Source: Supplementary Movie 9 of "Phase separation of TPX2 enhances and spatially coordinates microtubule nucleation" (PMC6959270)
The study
The authors work with purified proteins and with cytosol isolated from Xenopus laevis eggs arrested in meiosis II (no intact cells). They study how TPX2 acts with tubulin in branching microtubule nucleation, in which new microtubules start along existing ones.

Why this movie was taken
It tests the importin-α/β heterodimer, a regulator of TPX2, in the cytosol. Full-length TPX2 was added at 100 nM in all panels. Four panels, left to right, are labelled 0X, 1X, 2X and 3X importins a/b (fold amount relative to TPX2; 0X = none added). Cy5-tubulin (red) marks microtubules; mCherry-EB1 (green) marks growing microtubule plus ends. Vanadate is normally added in these assays to inhibit motors and prevent gliding. Imaged by TIRF microscopy at 18 °C in flow chambers. No clock or scale bar is visible in the frames supplied; the methods give 2 or 4 s per frame for such movies, but which applies here is not stated.

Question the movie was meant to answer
Does the amount of importin-α/β affect how many microtubules form in the presence of TPX2, and when?

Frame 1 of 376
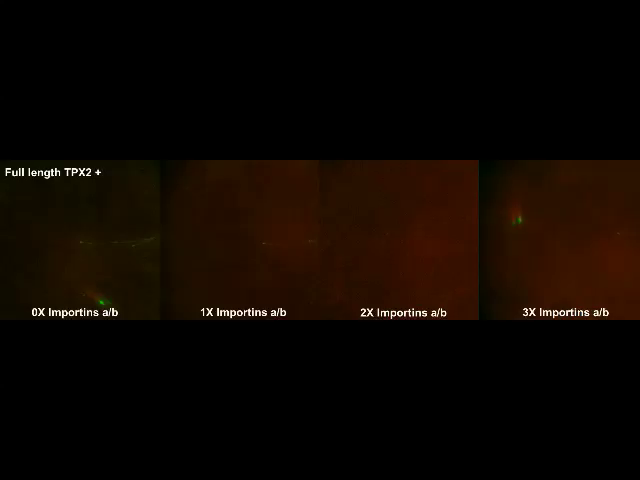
No intact cells are present: this is meiotic Xenopus egg cytosol, with soluble tubulin, EB1, endogenous nucleation factors and 100 nM added TPX2. In earlier work, TPX2 binds an existing microtubule, where it helps engage augmin and the γ-tubulin ring complex; the latter templates a daughter microtubule, usually at a shallow angle and with the mother's polarity. Because each daughter can become a mother, branching is autocatalytic, and a small difference in early nucleation can become a large difference in microtubule number. EB1 binds growing plus ends, so its comets report how many ends are elongating. Importin-α/β binds TPX2 and restrains it; in cells, RanGTP near chromosomes releases it. Here, raising the importin dose asks how much restraint delays or prevents this amplification.

The system is still near its starting point, with most tubulin probably unpolymerised, as the diffuse Cy5 haze suggests. A few faint filaments with EB1 puncta lie in the 0X cytosol and one or two in 1X; 2X and 3X each hold only a single faint speck, which in 3X lies away from its bright EB1-tubulin patch. That patch and the similar one in 0X could be small microtubule clusters or protein aggregates. No branched network is evident, and one frame cannot establish a dose effect.

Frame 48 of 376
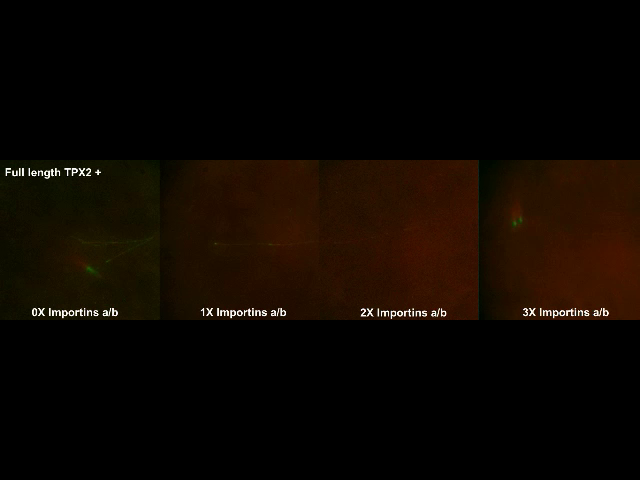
Elongation dominates so far, with little amplification, although 0X already offers a branch candidate. There, EB1-tipped ends advance in a shared direction along the main filament, and one microtubule diverging at a shallow angle, present from the start, lengthens. A second one peels away from the main filament between frames 12 and 36 behind its own EB1 tip, in the gap between the two, then disappears. Its polarity and shallow angle fit a TPX2-supported daughter, but a bundled neighbour splaying off would look the same; its loss fits catastrophe or leaving the TIRF layer.

In 1X, two comets advance one behind the other along a single line, suggesting a second plus end growing along its neighbour, perhaps a daughter held alongside. Dynein-driven gliding could also carry plus ends forward, but vanadate should suppress it. In 2X and 3X, the lone starting tips keep elongating: each dims at times but moves on, the 3X one trailing a faint filament, and further 2X tips start farther back by the end. Nucleation is thus sparse but not absent at high importin dose.

The 0X patch travels as a unit and then slows to a stop, probably drifting material rather than polymer growth; the 3X patch stays put.

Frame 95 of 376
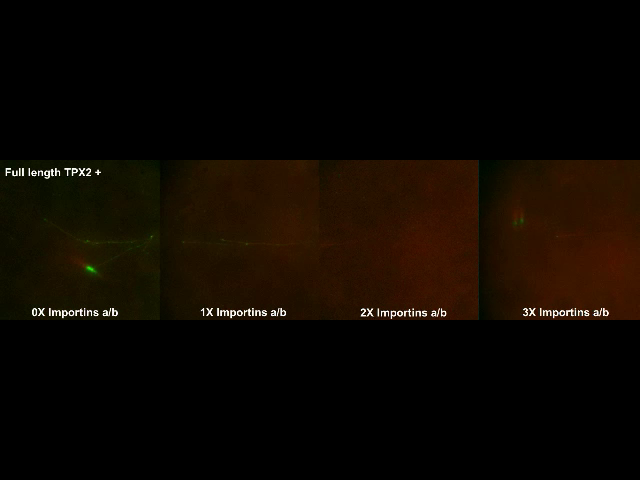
Plus ends are now multiplying along existing filaments at 0X, consistent with early TPX2-supported branching. The foremost EB1-tipped end keeps elongating, while further comets follow it with the same polarity and a short filament splays from the main one at a shallow angle. The lower branch has lengthened toward the EB1-tubulin patch, with a second comet on it midway through the interval. From about frame 80 another short microtubule leaves the older end steeply; in similar extract, branch angles centre on 0° with a spread of about 9° [PMC6519983], so this one may be independent. No single nucleation event is resolved, and rescued older ends could mimic daughters. The patch, now stationary, has probably settled on the surface.

At 1X, restraint looks incomplete: three comets now occupy the filament, one slightly off its axis. At 2X, two or three tips follow one another along a line and leave a faint filament. They leave the imaged area at the edge beside 1X, where no comet enters, so they belong to the 2X field and their loss is not the end of growth.

At 3X, a lone tip advances and leaves a short filament, so microtubules can elongate there, but no branching is seen, as expected if importins limit nucleation more than growth.

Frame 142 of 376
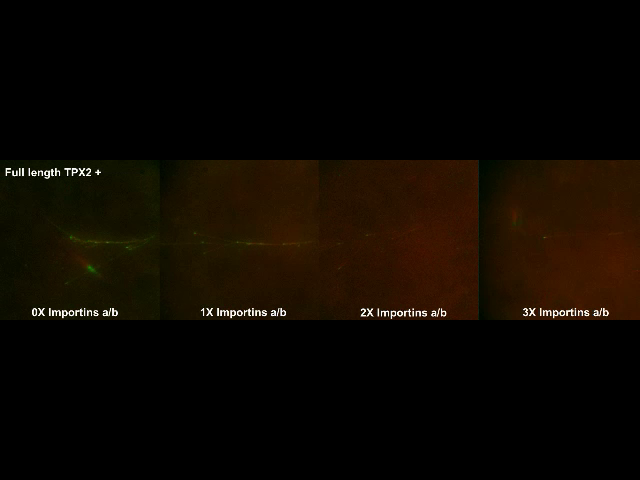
Branching amplification is probably under way at 0X: plus ends are accumulating faster than elongation of the original few could explain. Resolved EB1 comets rise from about nine to fifteen, crowding the main filament, where tubulin signal strengthens, and appearing just off its axis and on the lower branch with the mother's polarity. The lower microtubule's tip has grown past the EB1-tubulin patch and keeps advancing, so the patch neither captured nor capped it.

At 1X the same process appears delayed, not blocked. A string of comets marks a brighter filament, and two EB1-tipped filaments now diverge at shallow angles on opposite sides of the main line, the clearest branch candidates in this panel so far. The 2X cytosol also holds several faint growing microtubules: tips follow the original line, and from about frame 110 one leaves it more steeply and lengthens. These could be sparse branches or crossing independent microtubules; no dense array forms.

At 3X a second comet trails the leading tip on one long, faint filament; a daughter, a rescued end or an overlapping microtubule would all fit. The ordering agrees with importin-α/β limiting available TPX2, but each dose is one field with different starting filaments.

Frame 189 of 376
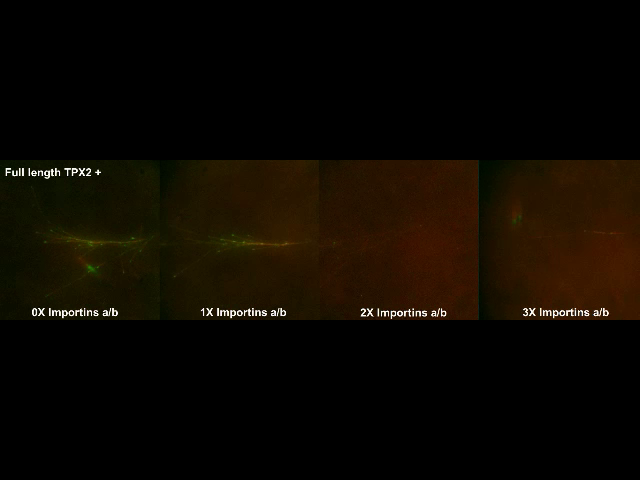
Branching has turned the 0X filament into a fan-shaped network, as expected when daughters serve as mothers. EB1 comets multiply along the trunk and splay out at its advancing end, while short filaments peel from its flank and lengthen, mostly at shallow angles and with shared polarity. From about frame 158 one microtubule leaves the older part almost at right angles, too steep for a typical branch and perhaps independent. Tubulin signal builds behind the comets, marking accumulated polymer. The lower microtubule's leading tip fades, but new comets follow along its track past the patch.

At 1X, a similar fan emerges after the 0X one, with a long side filament and clustered plus ends. This strengthens the reading that roughly equimolar importin-α/β delays amplification without preventing it, perhaps because enough TPX2 stays unbound.

At 2X, a few faint filaments persist, diverging slightly toward the panel edge, and comets follow their tracks until they leave view, so the lack of comet build-up partly reflects escape from the field. At 3X, successive tips follow one line and its tubulin signal strengthens, but no fan forms. Occasional daughters or rescued ends could explain both; growth persists while amplification remains weak.

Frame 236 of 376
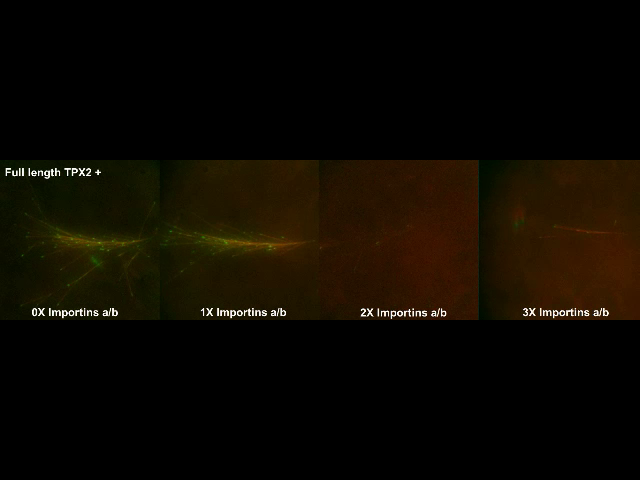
Branching is now self-amplifying at both 0X and 1X. The 1X fan approaches the 0X fan in extent, so roughly equimolar importin-α/β looks more like a delay than a cap. At 1X, daughters keep appearing along the trunk, including its older part: new EB1 comets emerge off-axis there, then advance outward with shared polarity while leaving tubulin-labelled filaments behind. This fits nucleation along the mother's lattice, not only near its leading tip.

At 0X the main fan thickens and spreads. From its older end, other microtubules elongate at steep angles, one away from the fan's direction; these may be independent microtubules or unusually angled branches.

At 2X, new plus ends keep starting from the same older region and run along two or three faint, persistent filaments, while one short microtubule leaves them steeply. Polymer is very sparse, but nucleation recurs, as weak residual branching would allow. At 3X the filament lengthens and brightens, with a second comet-tipped line diverging slightly from it and a late comet off its axis. These could be rare daughters, so suppression may be incomplete; which of the two high doses restrains more cannot be judged from fields with different starting filaments.

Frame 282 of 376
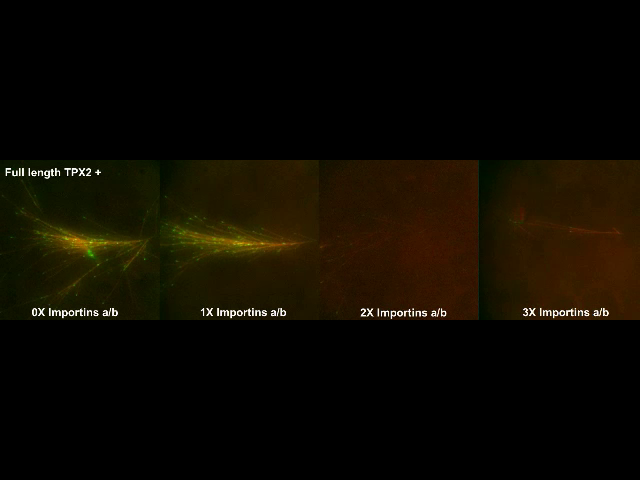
Branching is now spreading through secondary mothers at 0X, the behaviour expected of an autocatalytic process. The lower microtubule, once marked by one or two comets, carries several EB1-tipped ends and splays toward its advancing end, becoming a small fan of its own. Another comet-bearing bundle thickens near the main fan's older end. Tubulin signal builds in the main trunk as it widens around the EB1-tubulin patch, so polymer accumulates there without needing the patch as a nucleation centre.

At 1X, the fan also fills in and broadens with shared polarity, now rivalling the main 0X fan; the effect of equimolar importin-α/β still looks like a delay.

At 2X, several faint filaments now spread from one older region toward the panel edge, with comets passing along them, and another grows away from that region at a steep angle. This looks like a very sparse branched array, although independent microtubules sharing that region could resemble it. At 3X, successive tips extend to the patch, and a closely aligned second filament and a short, steeper one at the older end suggest a few extra nucleations, branched or independent. Polymer grows at both high doses, but amplification remains very weak.

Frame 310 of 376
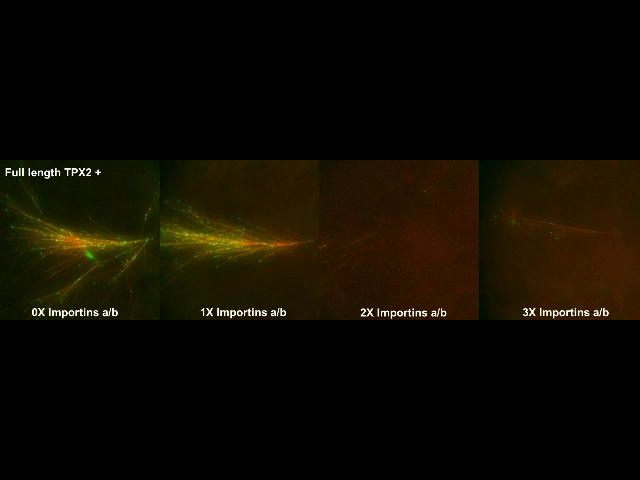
The 0X and 1X networks are still amplifying, although 1X gains ends more slowly in proportion than before; growing ends leaving view and overlapping comets could explain that without tubulin or factors running short. At 0X, the trunk's core gains tubulin signal while EB1 comets keep streaming outward, as expected when older lattice accumulates behind growing ends; EB1 favours the newly added, GTP-like lattice. More filaments now fill the space between the main fan and the thickening lower fan, so the two begin to overlap. The EB1-tubulin patch fades and returns while the fan grows steadily, probably by shifting in and out of the TIRF layer.

At 1X, comets become denser across the whole fan, which now matches the main 0X fan, about 68 resolved comets each; only the extra 0X bundles keep that field ahead.

At 2X, the sparse array gains tubulin signal, and a separate short microtubule starts well away from it near frame 305, probably independently. At 3X, the filament separates into two or three narrowly diverging lines, and from about frame 288 EB1 tips leave its underside at a shallow angle with the same polarity. Slow, residual branching is now more plausible there, though bundled independent microtubules could splay similarly.

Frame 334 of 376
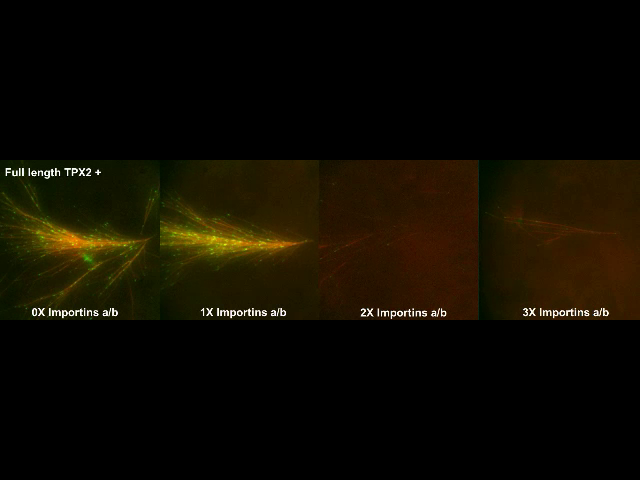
Polymer is now building up faster than growing ends in the oldest parts of the branched networks. At 0X, the tubulin-rich core brightens and widens, while EB1 comets keep moving out along the diverging filaments. Continued branching from the trunk would do this, because each daughter leaves lattice behind its tip and adds to the overlap near its origin. The lower fan keeps sending out comets, so growth has not visibly stalled.

At 1X, tubulin signal also strengthens along the trunk and comets remain dense. The fan keeps pace with the main 0X fan, so importin-α/β at this dose still looks mainly like a delay; whether it limits the final extent cannot be told while both grow.

At 3X, the filaments leaving the underside of the main bundle lengthen and part into two EB1-tipped ends, one nearly parallel to the bundle and one at a steeper angle. Shared polarity and a common point of departure make these the strongest branch candidates in this panel, though bundled neighbours peeling away would look similar. At 2X, the sparse fan brightens and the separate microtubule lengthens slowly away from it. High importin therefore leaves steady elongation with slow additions.

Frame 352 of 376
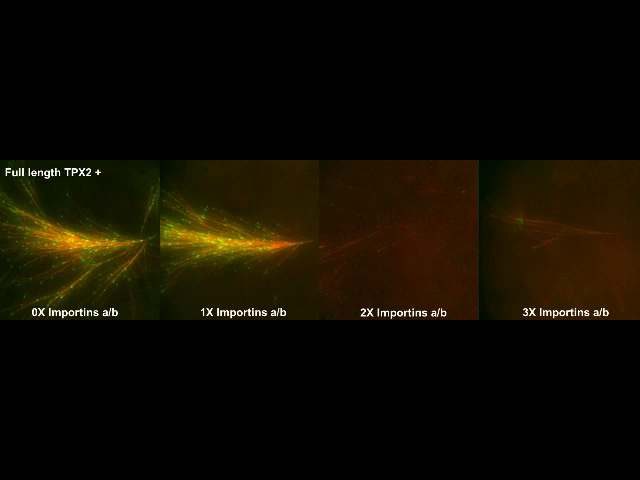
Branching continues from both daughters and trunk at 0X and 1X. At 1X, a side bundle fans into several narrowly diverging filaments, with EB1 comets passing repeatedly through its splitting region and outward, as expected if daughters there serve as mothers. Comets stay dense within the 1X trunk. In the 0X core, tubulin keeps rising while the number of resolved comets barely changes, so lattice continues to accumulate there faster than visible ends, although overlapping comets would be undercounted. At the 1X fan's narrow, older end, tubulin dominates and comets are sparse. The 0X core persists while the patch largely fades, again arguing against the patch as its organiser.

At 3X, the side branch lengthens behind an EB1-marked tip, though its origin remains unresolved. At 2X, the sparse fan's filaments strengthen and a curved bundle becomes distinct at its older end. The separate microtubule keeps growing away from it, and a second one with the same heading appears, both probably independent nucleations. High importin-α/β thus leaves growth and some nucleation possible while amplification stays weak.

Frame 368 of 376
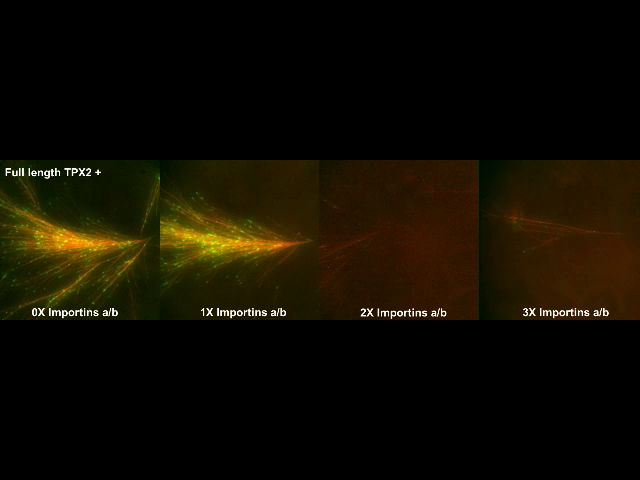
Branching networks at 0X and 1X keep adding polymer, with no visible plateau, though each takes longer to double than earlier in the movie. At 0X, the tubulin-rich core widens along the trunk while EB1 comets continue to stud it and move out along its fringe. New growth is therefore still leaving lattice behind, probably through continued branching in the core, although overlapping ends there cannot be counted. Filaments between the main and lower fans become more distinct. At 1X, comets remain dense along the trunk and splayed ends, while the narrow older end stays tubulin-rich, so the delayed network is still active.

At 2X, the separate EB1-tipped microtubule grows away from the sparse fan, opposite to most of its filaments, and its tip leaves view at the panel edge near frame 360 while its lattice stays. That opposite polarity favours independent nucleation over a branch. Comets still pass along the fan. At 3X, the side branch lengthens slowly and carries two tips, without a clear new branch. Weak amplification still fits importin-α/β limiting available TPX2.

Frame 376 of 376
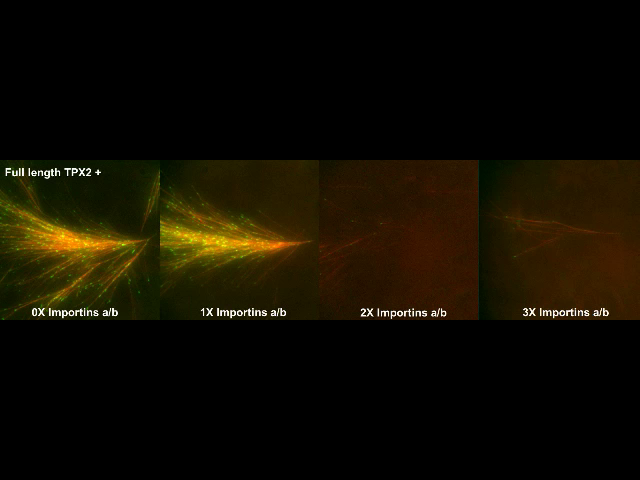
Branching networks at 0X and 1X are still growing as the recording ends, so no final microtubule number has been reached. EB1 comets keep running outward through both fans and along the 0X lower bundle, while tubulin stays concentrated in the older trunks; the change over so few frames is mostly elongation.

At 2X, comets still move along a sparse fan of about half a dozen faint filaments. At 3X, the side branch lengthens faster than just before, its EB1-marked tip moving away from the main bundle.

Across the movie, equimolar importin-α/β mainly delays amplification: its fan ends with about as many resolved plus ends as the main 0X fan. Two- or threefold excess leaves roughly 3–5% of the 0X gain in tubulin signal, but sparse networks still form and elongate. A drop this sharp would be expected if importins titrate TPX2, which binds them with nanomolar affinity in a 1:1:1 complex [PMC8390506]. They also suppress TPX2 condensation in vitro [PMC8390506], which this movie does not report, so lost TPX2 and lost condensation cannot be separated. The single field per dose, different starting filaments and weak 2X–3X ordering leave the exact threshold uncertain.

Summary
In this meiotic egg cytosol, TPX2 supports nucleation of new microtubules along existing ones. Daughters can become mothers, so number can rise autocatalytically; importin-α/β binds and restrains TPX2. The frame interval is 2 or 4 s, so times are given both ways.

At frame 1, each field held at most a few filaments. By frame 142 (about 4.7 or 9.4 min), EB1-marked plus ends were multiplying along the 0X filament, while 1X carried a string of comets and two side filaments. A fan was clear at 0X by frame 189 (6.3 or 12.5 min), with a smaller one emerging at 1X. By frame 282 (9.4 or 18.7 min), both were dense fans of mostly shared polarity, and the lower 0X bundle was fanning too. Both still grew at frame 376 (12.5 or 25 min). At 2X and 3X, microtubules elongated but stayed few, forming only sparse arrays: 2X a faint fan by about frame 282, 3X a narrow bundle with a side branch from about frame 288.

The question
Partly answered. Importin-α/β dose tracks with microtubule number: near the end about 160–170 comets are resolved at 0X, about 110 at 1X, and only about 5–15 at 2X and 3X, where tubulin signal gained roughly 3–5% of the 0X gain. Timing also differs: 1X reaches a given comet number roughly 10–55 frames after 0X, and its fan matches the main 0X fan from about frame 282. Equimolar importin therefore appears mainly to delay amplification, and two- or threefold excess to suppress it strongly, but not completely, through the recording. In a companion dose series without added importins (Supplementary Movie 5), 25 nM TPX2 formed no fan, while 50 nM formed one later than 100 nM, so a steep response to active TPX2 is plausible.

The strong suppression is clear in these fields, although faint comets, overlap and tips leaving view make counts approximate. The 1X delay is less certain, because 0X began with more filaments and each dose is one field. The 2X–3X order, exact threshold and final numbers remain unresolved, and later amplification at high dose cannot be excluded.

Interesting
1. Comets at 2X and 3X advance at least as fast per frame as at 0X (medians about 1.1 and 0.85 against 0.7–0.9 pixels), assuming panels share scale and frame interval. Importins may limit nucleation while sparing elongation. Moderately confident; measure nucleation rate per mother length across replicate doses, and test an importin-binding-deficient TPX2.

2. At 0X, microtubules leave the main fan's older end at steep angles from about frame 80, and some later become bundles. Branch angles in similar extract centre on 0° with a spread of about 9° [PMC6519983], so these are probably not ordinary branches; independent nucleation nearby or linked minus ends are possible. Low confidence; track each origin at single-filament resolution, with labelled augmin and γ-TuRC, and deplete each.

3. At 1X, the fan's narrow older end stays tubulin-rich with few comets, while comets crowd farther along. Earlier work found branches starting preferentially near mothers' minus ends, after slow TPX2 deposition on old lattice [PMC6519983], so sparse comets there probably mean that daughters grow away from their origins, not that nucleation is absent. The pattern is fairly clear, its cause uncertain; image labelled TPX2 and map nucleation against lattice age at each importin dose.

